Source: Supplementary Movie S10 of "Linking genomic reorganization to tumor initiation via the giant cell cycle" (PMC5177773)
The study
The authors treat human ovarian cancer cell lines overnight with a single dose of paclitaxel (500 nM), a drug that disables the mitotic spindle, return them to regular medium, and follow surviving polyploid giant cancer cells by live fluorescence time-lapse and other methods.

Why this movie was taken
It belongs to a set tracking cell cycle phase in Hey cells carrying FUCCI (red protein fused to Cdt1, green protein fused to geminin). Red means G1; yellow, the G1 to S transition; green, S, G2 and early M; colourless, late M to early G1. The individual legends indicate a paclitaxel-treated cell, although a general heading in the supplement numbers the untreated movie inconsistently. Recording for the matching figure panel started on day 1 after paclitaxel. Single fluorescence panel, no clock. Stated interval 30 min and total 145 h; the file has fewer frames (257) than this implies, so exact times are unsure. Scale bar 50 µm.

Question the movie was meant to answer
How do the FUCCI colour and the size, shape and number of nuclei change over time in a paclitaxel-treated cell, and does it divide?

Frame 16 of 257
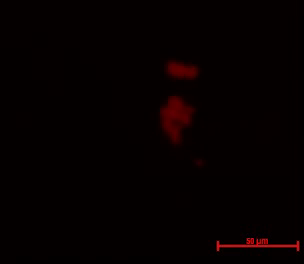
These are Hey ovarian cancer cells reporting cell cycle phase through two degradation-controlled proteins. The Cdt1 reporter accumulates in G1 and is normally destroyed through SCF-Skp2 from S phase onward; the geminin reporter builds up through S and G2 and is removed by APC/C from late mitosis (PMC10958192). Paclitaxel stabilises microtubules, so the spindle cannot segregate chromosomes properly.

The cell opens the movie apparently in mitosis, then leaves it with two unequal nuclear masses. In frames 1-7 (about 3 h) geminin reporter, with Cdt1 reporter from frame 2, fills one smooth sphere about 25 µm across, as in the rounded mitotic cell of the untreated movie from this study. Geminin dips at frame 7 and is gone at frame 8, the abrupt loss expected of APC/C at mitotic exit. Cdt1 reporter persists, so there is no reporter-free gap. By frames 8-9 the signal gathers into a bar-shaped body, later about 20 by 10 µm with roughly 30% of the Cdt1 signal, and a larger lobed mass, about 28 by 19 µm. A faint fragment sits beyond that mass. The two bodies separate and lie nearly 30 µm apart by frame 16.

This looks like a failed, probably multipolar, segregation followed by unequal division or budding. A giant interphase nucleus breaking up is possible but would not explain the sudden geminin loss. Without cell borders or a DNA label, cytokinesis and polyploidy remain inferences.

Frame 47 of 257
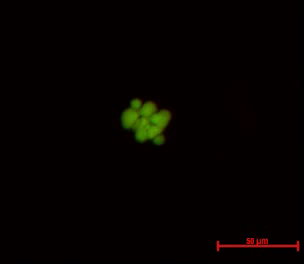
The larger product of the opening mitosis has left G1 and entered S phase without dividing again. Geminin reporter appears in it from about frames 27-30, roughly 10-12 h after mitotic exit, and climbs steadily to frame 45, which fits APC/C-Cdh1 switching off. The Cdt1 reporter does not fall: its total in the cluster stays level or rises slightly even when geminin dominates. SCF-Skp2 therefore probably acts weakly or slowly on it here, and early S is likely but not certain. Between frames 46 and 47 geminin more than doubles and the bar-shaped body vanishes while Cdt1 is unchanged, so some recording time is probably missing and that step is not a true rate.

The lobed mass spreads from about 400 to 500 µm² by frame 45, then resolves into about eight rounded bodies, roughly 7 to 13 µm across, partly through sharper focus. They are probably nuclei re-formed around separate chromosome groups. They change phase almost together, which suggests one shared cytoplasm carrying common cyclin-CDK activity. Replication without another division would raise ploidy, but DNA is not measured.

The bar-shaped product moves nearly 70 µm away by frame 45 and falls out of step, with Cdt1 still brightening and about half the cluster's geminin-to-Cdt1 ratio. It has probably become a separate, smaller daughter cell, whereas the small fragment rejoins the cluster by about frame 21.

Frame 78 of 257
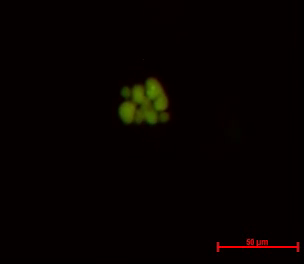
The polyploid-looking survivor appears to pass through S/G2 and then begin losing geminin without entering mitosis. The geminin reporter rises to a plateau around frames 58-67, then falls in all the nuclei to about two-thirds of its peak by frame 78. The Cdt1 reporter persists underneath throughout, nearly constant and rising slightly at the end, so the changed balance comes mainly from geminin loss. Focus or bleaching would not easily dim only one reporter in every nucleus.

The same rounded nuclei remain recognisable throughout. Both reporters stay confined to them, whereas in the opening mitosis they filled one smooth sphere and geminin vanished within about an hour; here it declines over several hours. APC/C-Cdh1 has probably reactivated from G2, returning the cell toward G1 in an endocycle-like switch; a slow or stalled S/G2 remains possible.

The nuclei spread apart and rearrange. Their summed projected area grows by roughly 10%, but the largest clear nucleus stays near 12 µm, so spreading may explain the gain, and no fusion is evident.

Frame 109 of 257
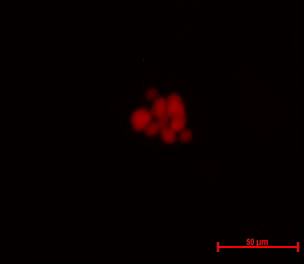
The cell has now gone from an S/G2-like state back to a G1-like one without visible mitosis or division, which strengthens the case for mitotic bypass over a simple S/G2 stall. Geminin reporter fades in all the nuclei and is undetectable by frame 91, roughly 7 h after frame 78, while Cdt1 reporter, never lost, keeps brightening to frame 109. Faint geminin remains visible in a neighbouring cell at frames 88-92, so the loss is not simply failed detection. APC/C-Cdh1 is probably destroying geminin as falling CDK and SCF-Skp2 activity spares Cdt1.

The contrast with the opening mitosis is the best evidence. There, geminin was lost within about an hour from a rounded cell that then broke into new bodies; here it drains for about 12 h from peak level, with the same nuclei in nearly the same arrangement, making envelope breakdown and reassembly unlikely. The absence of a reporter-free phase decides nothing, because Cdt1 reporter also persisted through that mitosis. The nuclei switch together and travel as a group, supporting a shared cytoplasm. The smallest remain dimmer, perhaps from less depth or weaker import. The cluster covers somewhat more area as its nuclei spread, but no single nucleus clearly enlarges or fuses.

A true endocycle requires another S phase; permanent, senescence-like exit from G2 could look identical so far.

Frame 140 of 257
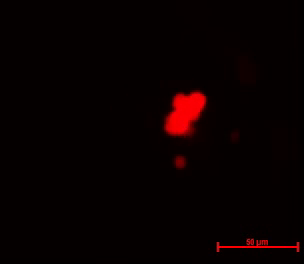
The cell stays in a G1-like state and starts no second S phase. Geminin reporter remains undetectable while Cdt1 reporter keeps rising in the large nuclei, from moderate at frame 114 to display saturation in much of the clump by frames 126-140. Roughly a day has passed since geminin disappeared, so APC/C-Cdh1 probably stays active and SCF-Skp2 low, letting Cdt1 reporter accumulate. A long G1 or a senescence-like arrest both fit.

The nuclei, stable until frame 117, now rearrange repeatedly and quickly. They gather into a changing chain or clump, with some blurred above or below the focal plane, so the cell has probably thickened or contracted. Stacking adds to the apparent brightness, and saturation hides boundaries, so fusion is not shown. Rounding for mitosis is unlikely without geminin.

Two of the smallest nuclei, already at the cluster's rim, swing clear of the clump. One touches it again by frame 129; the other stays up to about 18 µm from its edge until frame 135, then lies against it at frames 136-137. A similar 7 µm body emerges on the opposite side at frame 138 and is about 12 µm away by frame 140; which nucleus it is cannot be told. Such returns favour small nuclei swinging within one cytoplasm over shed pieces. A still fainter spot keeps its place while the whole group moves past, so it probably belongs to another cell or debris.

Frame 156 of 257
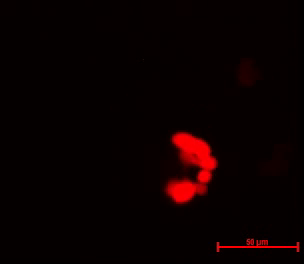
The cell remains in its G1-like state. The Cdt1 reporter stays saturated in most nuclei and no geminin signal returns over roughly 8 h, so nothing shows renewed S phase or mitosis. The nuclei instead redistribute: the clump opens into an arc by frame 145, then a broken ring around a nucleus-free centre, and the whole group moves about 30 µm. Separate rounded nuclei reappear, so at least some of the clump was overlap rather than fusion.

The upper and lower groups drift apart around frames 151-153, while small nuclei line up along one side and nearly bridge them by frame 156. That resembles nuclei rearranging in one cytoplasm more than division. Microtubules and dynein anchored at a central centrosome cluster could arrange such a ring, but neither is labelled.

The dim 7 µm outlying body first lies farther off, about 20 µm from the clump at frames 142-143, then travels with the group and touches the lower nucleus by frames 150-151, ending in line with the bridging small nuclei. That argues against shedding and favours a small nucleus within the same cell, although contact between neighbours is still possible. A second dim, blurred nucleus lies against the other flank of the lower nucleus. The stationary faint spot is lost from view by about frame 142; it did not move with the cell.

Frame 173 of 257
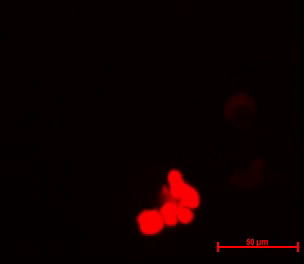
The cell holds its G1-like state for roughly another 8-10 h: Cdt1 reporter stays saturated in most nuclei, geminin reporter does not return, and no nuclear envelope breakdown is evident. Any endocycle has therefore paused for well over a day. A long G1 and a senescence-like arrest remain indistinguishable.

The nuclei move about 25 µm as one group, with the largest now leading, so the cell is probably still migrating. The nucleus-free centre narrows and has largely closed by frames 170-173 as the smaller nuclei pack between the large leading nucleus and the trailing cluster. The two groups therefore do not complete the separation seen earlier, which argues against division and favours a shared cytoplasm, probably with microtubule and actomyosin forces rearranging its contents.

The leading nucleus measures about 15 µm, larger than the early nuclei. The blurred nucleus on its outer flank slides into its outline at frames 157-159, so overlap is the likeliest reason, although fusion cannot be excluded under saturation. The small dim body on its other flank seems to join the row of small nuclei beside it by frame 160, but cannot be followed individually, so its loss cannot be claimed.

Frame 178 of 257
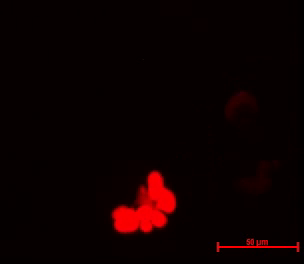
The cell stays in its G1-like state for another 2.5-3 h. Cdt1 reporter remains saturated, no geminin reporter appears, and the nuclei keep their separate outlines, so neither S phase nor mitosis has resumed. The whole nuclear group travels another 12-15 µm with the same nucleus leading, which suggests the cell is still migrating, with active actomyosin and adhesions, despite its long cell cycle pause. Motility does not decide between a long G1 and senescence.

The leading body, nearly round at first, develops a notch and a second lobe by frames 177-178. It is therefore probably two overlapping nuclei sliding apart, or one lobed nucleus turning, which weakens enlargement as the reason for its 15 µm width. Nuclear fission or budding could look similar, but saturation hides any internal boundary. A dim, blurred body stays in the hollow between the two arms and moves with them, consistent with an out-of-focus nucleus or micronucleus in the same cytoplasm.

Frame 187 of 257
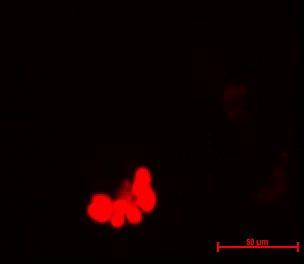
The cell stays in its G1-like state for another 4.5-5 h: Cdt1 reporter remains saturated, geminin reporter stays undetectable, and the separate nuclei persist, so there is still no sign of S phase or mitosis. It is probably still crawling, because most nuclei advance another 12-18 µm in the same direction. The rearmost elongated nucleus advances only about 8 µm, so the arc opens slightly, as if the nuclei are loosely coupled within one moving cytoplasm.

The leading body rounds up, shows about three lobes around frame 181, then becomes compact again with a shallow notch by frame 187. This reversal argues against the fission or budding I considered and favours overlapping nuclei sliding or a lobed nucleus turning; saturation hides which. The dim body keeps its place between the arms.

Two very faint Cdt1-channel bodies well behind the group do not follow it, so they probably belong to other cells, although their weak signal could be out-of-focus nuclei or autofluorescence.

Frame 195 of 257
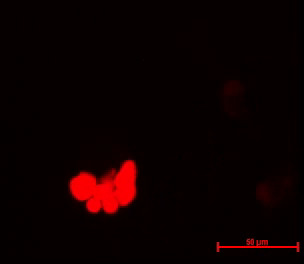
The cell stays in its G1-like state for another 4-4.5 h: Cdt1 reporter remains saturated, no geminin reporter returns, and the separate nuclei persist, so neither S phase nor mitosis has resumed. It is probably still crawling. The leading and small nuclei advance about 16-18 µm and the rear nucleus about 12 µm, yet the arc swings round by roughly 20° instead of stretching further. The opening noted earlier therefore does not progress toward separation, and the nuclei turn like linked cargo in one cytoplasm, possibly held by microtubules or a shared actomyosin network.

The leading body loses its notch and becomes nearly round, about 16 µm across, by frames 194-195. This again fits overlap or turning, while saturation prevents any claim of fusion or growth. The dim body stays between the arms.

Of the two faint bodies behind, one changes from a curved streak to a compact, uneven form, which makes a moving neighbouring cell more likely than inert debris; the other barely moves.

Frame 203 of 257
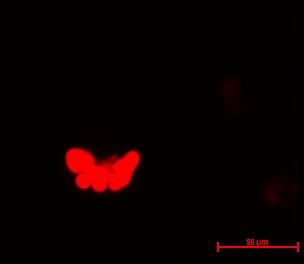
The cell stays in its G1-like state for another 4-4.5 h: Cdt1 reporter remains saturated, geminin reporter does not return, and the separate nuclei persist, so there is still no sign of S phase or mitosis. The nuclear group changes course, drifting toward its large end until about frame 200 and then moving mainly toward the open side of the arc. Because the faint neighbouring bodies do not share this movement, stage drift is unlikely, and the cell has probably repolarised its crawling, although no leading edge is visible.

The large and small nuclei advance about 16-17 µm, but the elongated one moves only about 8 µm and tilts outward by roughly 20°, flattening the arc. The nuclei therefore seem flexibly linked rather than rigidly coupled. The large body changes from nearly round to oval, about 20 by 14 µm, consistent with turning, overlap or deformation; neither growth nor fission is shown. The dim body still travels between the arms.

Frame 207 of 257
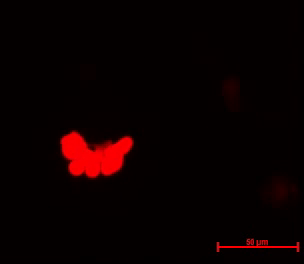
The cell stays in its G1-like state for another 2-2.3 h: Cdt1 reporter remains saturated, no geminin reporter returns, and the separate nuclei persist, so neither S phase nor mitosis has resumed. It is probably still crawling on its new course, since every nucleus advances about 10 µm toward the open side of the arc while the faint neighbouring bodies stay roughly in place. The elongated member no longer lags, which fits flexibly linked nuclei catching up within one cytoplasm.

The elongated member gains a notch in its outer edge by frames 206-207, marking off a narrow arm from a rounder base. My earlier description of it as a single nucleus may therefore be wrong: it is probably two overlapping nuclei, although one bent or lobed nucleus would look similar. The large body likewise turns from a smooth oval into an angular form with a blunt tip. Given its earlier reversible changes, turning, overlap or local deformation is likelier than budding, but saturation hides any internal boundary. The dim body still travels between the arms.

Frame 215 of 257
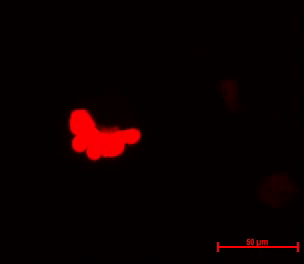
The cell stays in its G1-like state for another 4-4.5 h: Cdt1 reporter remains saturated, no geminin reporter returns, and nothing suggests S phase, mitosis or division. It is probably still crawling toward the open side of the arc, with a pause around frames 210-212, because the nuclear group advances while the faint neighbouring bodies stay nearly in place. The large body and the small nucleus beside it move about 15 µm, the middle of the group about 10 µm and the far arm only about 6 µm, so the nuclei turn and rearrange as flexibly linked cargo.

That arm swings outward and ends in a rounded knob with a narrower neck, which strengthens the view that it is a separate nucleus sliding off its base, although a lobed nucleus remains possible. The cleft between the middle nuclei closes by frame 210, probably through crowding or overlap; saturation prevents a claim of fusion. The large body loses its blunt tip by frame 211, again arguing against budding. The dim body narrows to a strip along the inner edge, probably partly covered.

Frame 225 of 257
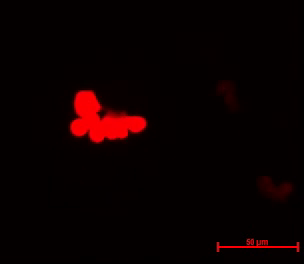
The cell stays in its G1-like state for another 5-5.6 h: Cdt1 reporter remains saturated, no geminin reporter returns, and the separate nuclei persist, so neither S phase nor division has resumed. It is probably still crawling toward the open side of the arc, slowly until frame 220 and then faster, because the large nuclear body advances about 12 µm and the far arm about 8 µm while the faint neighbours stay in place.

The broad central mass separates along its outer edge into two small lobes by frames 223-225, and clefts around the large body and the nucleus beside it deepen. Nuclei that had crowded together are probably spreading apart, which supports overlap over fusion, although lobulation of one nucleus could look similar. The far arm's neck thickens again, so my earlier idea that its knob was sliding off gains no support.

One faint neighbour changes from a diffuse disc into a brighter, curved two-lobed body, probably a living cell whose lobed nucleus reshapes or comes into focus.

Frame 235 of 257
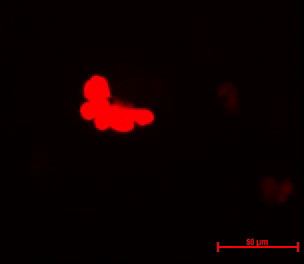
The cell stays in its G1-like state for another 5-5.6 h: Cdt1 reporter remains saturated, geminin reporter does not return, and there is no sign of S phase, mitosis or division. It probably keeps crawling, first toward the large-nucleus end and then, from about frame 230, also toward the open side of the arc. The large body and the nucleus next to it advance 11-12 µm and the far arm about 6-7 µm, so the group again turns slightly as loosely linked nuclei.

The two small central lobes shift and, by frames 232-235, close into one broad, smooth bulge. This reverses the spreading I described at frame 225; overlapping nuclei sliding past each other still explains it best, since saturation hides any fusion.

The brighter of the two faint neighbours now resolves into two bodies with a cleft between them. With weak Cdt1 reporter throughout and no visible geminin, a lobed or multinucleate cell changing shape or focus is likelier than division.

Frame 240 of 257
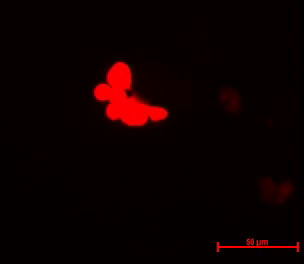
The cell stays in its G1-like state for another 2.5-2.8 h: Cdt1 reporter remains saturated, geminin reporter does not return, and the separate nuclei persist, so S phase and mitosis have not resumed. It is probably crawling faster, because the large body advances about 16 µm, more than in the previous interval of twice the length, while the faint neighbours stay nearly in place. The central bulge and far arm advance only about 8 µm, with the large body leading. The whole group nevertheless stays about 49 µm from end to end, so it bends and reshapes rather than stretching, as expected of linked nuclei in one cytoplasm.

Nuclei that had been crowded come apart locally: the small round nucleus slides outward until only a narrow bridge joins it to the rest, and a gap opens behind the large body. The large body shows a shoulder around frames 236-237, then becomes a smooth oval by frame 240, again fitting overlap or turning over budding. None of this indicates division.

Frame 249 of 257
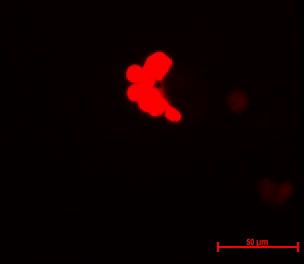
The cell stays in its G1-like state for another 4.5-5 h: Cdt1 reporter remains saturated, geminin reporter does not return, and the separate nuclei persist, so neither S phase nor mitosis has resumed. It is probably still crawling. The nuclei move little until frame 243, then advance mainly toward the open side of the arc. Overall, the large body and small round nucleus travel about 23-25 µm, the central bulge about 14 µm and the far arm about 9 µm. The arc therefore swings round by roughly 30° while staying about 47-49 µm from end to end, so the nuclei turn as a linked group and show no progress toward division.

The far arm narrows to a thin neck behind a rounded knob by frame 249, which revives the idea of a separate nucleus, although a lobed one remains possible. The small round nucleus again packs against the others, and the large body's shoulder at frame 245 softens by frame 249, fitting overlap or turning over budding. The dim body still lies along the inner edge.

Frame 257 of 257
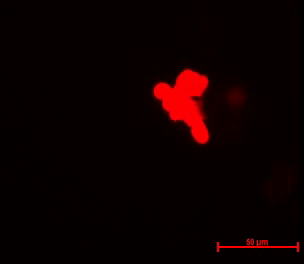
The cell ends the recording in its G1-like state: Cdt1 reporter remains saturated, no geminin reporter returns, and neither mitosis nor division is visible. A small geminin-positive object briefly touches the field edge at frame 253, probably another cell in S/G2. If so, geminin could still be detected, making its absence here more convincing.

The cell is probably crawling faster. All the nuclei, including the formerly lagging far arm, advance about 20-23 µm in 4-4.5 h, consistent with linked cargo in one cytoplasm. The large body splits along its outer edge into two lobes at frames 253-254, then partly closes to a shoulder, while the arm's thin neck thickens. These reversals again favour overlap or turning over budding. One faint neighbour nearly fades, perhaps through focus.

Overall, the movie shows an apparent mitosis at the start that yields two unequal products. The larger then goes through one S/G2-like phase and an apparent return toward G1 without a second division, and starts no second S phase. A completed endocycle, long G1 and senescence-like arrest remain unresolved.

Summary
FUCCI reports cell cycle phase through regulated destruction: SCF-Skp2 normally removes the Cdt1 reporter from S phase onward, and APC/C removes geminin from late mitosis through G1. This treated Hey cell begins as a 25 µm sphere filled by both reporters, probably a mitotic cell. Geminin is lost within about an hour (frames 6-8, about 3-4 h), and two unequal nuclear masses separate. The smaller, bar-shaped one, with about 30% of the Cdt1 signal, moves nearly 70 µm away and falls out of step, so it is probably a separate daughter. The larger, lobed mass gains geminin from frames 27-30 and shows about eight rounded nuclei by frame 47 (about 23-26 h or more, because time is probably missing just before it). Geminin plateaus around frames 58-67, then drains over about 12 h and is undetectable by frame 91 (45-51 h). Cdt1 reporter persists throughout. The nuclei also persist, so APC/C-Cdh1 was probably reactivated without a second mitosis. For the remaining 83-94 h the cell stays G1-like, with Cdt1 reporter saturated in much of it from about frames 126-140. The nuclei clump, open into a ring, then travel as a flexible arc, probably carried by a crawling cell. Small nuclei swing clear of the clump and return.

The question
The movie answers this partly. The reporter sequence is clear: both (frames 2-7), Cdt1 alone (8 to about 26), both with geminin rising (27-46), mainly geminin over persistent Cdt1 (47-78), then Cdt1 alone (91-257). The cell probably divides once, unequally, at the start, although cytokinesis is not seen. The large product does not visibly divide again: groups that drift apart at frames 151-156 close by 170-173, and the nuclei still travel together at 257. One sphere becomes a bar and a lobed mass, and the mass becomes about eight nuclei. Its projected area grows from about 400 to 500 µm² before S phase dominates and more slowly later, partly through spreading. Saturation, overlap and focus prevent a reliable later count or proof of fusion or budding. Without cell borders or a DNA label, shared cytoplasm and polyploidy remain inferred. A long G1 and senescence-like arrest remain unresolved.

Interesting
First, the cell loses geminin in two ways: within an hour from a rounded cell at frames 6-8, but over about 12 h from intact nuclei at frames 68-91. The slow loss could mean premature APC/C-Cdh1 activation in G2; after DNA damage, exit from G2 depends on p53, p21 and APC/C-Cdh1 (PMC5418196). I am fairly sure that a second mitosis was bypassed, but unsure of the cause. Faster imaging with a histone label, a CDK2 sensor and Cdh1 or p21 depletion would test it; EdU and senescence markers would separate endocycling from arrest.

Second, the unequal products diverge: by frame 45 the smaller has about half the larger's geminin-to-Cdt1 ratio, while nuclei within the larger switch nearly together. Separate versus shared cytoplasmic CDK activity would explain this. The smallest nuclei stay dimmer (frames 47-109), perhaps from less depth or, as a guess, weaker import. A membrane label, an import reporter and lamin staining would help.

Third, the nuclei form a ring with an empty centre (frame 156), and the group later keeps moving despite the long pause. Clustered centrosomes and dynein might organise them, though my confidence is low. Centrosome and microtubule labels, with dynein or myosin inhibition, would test this.

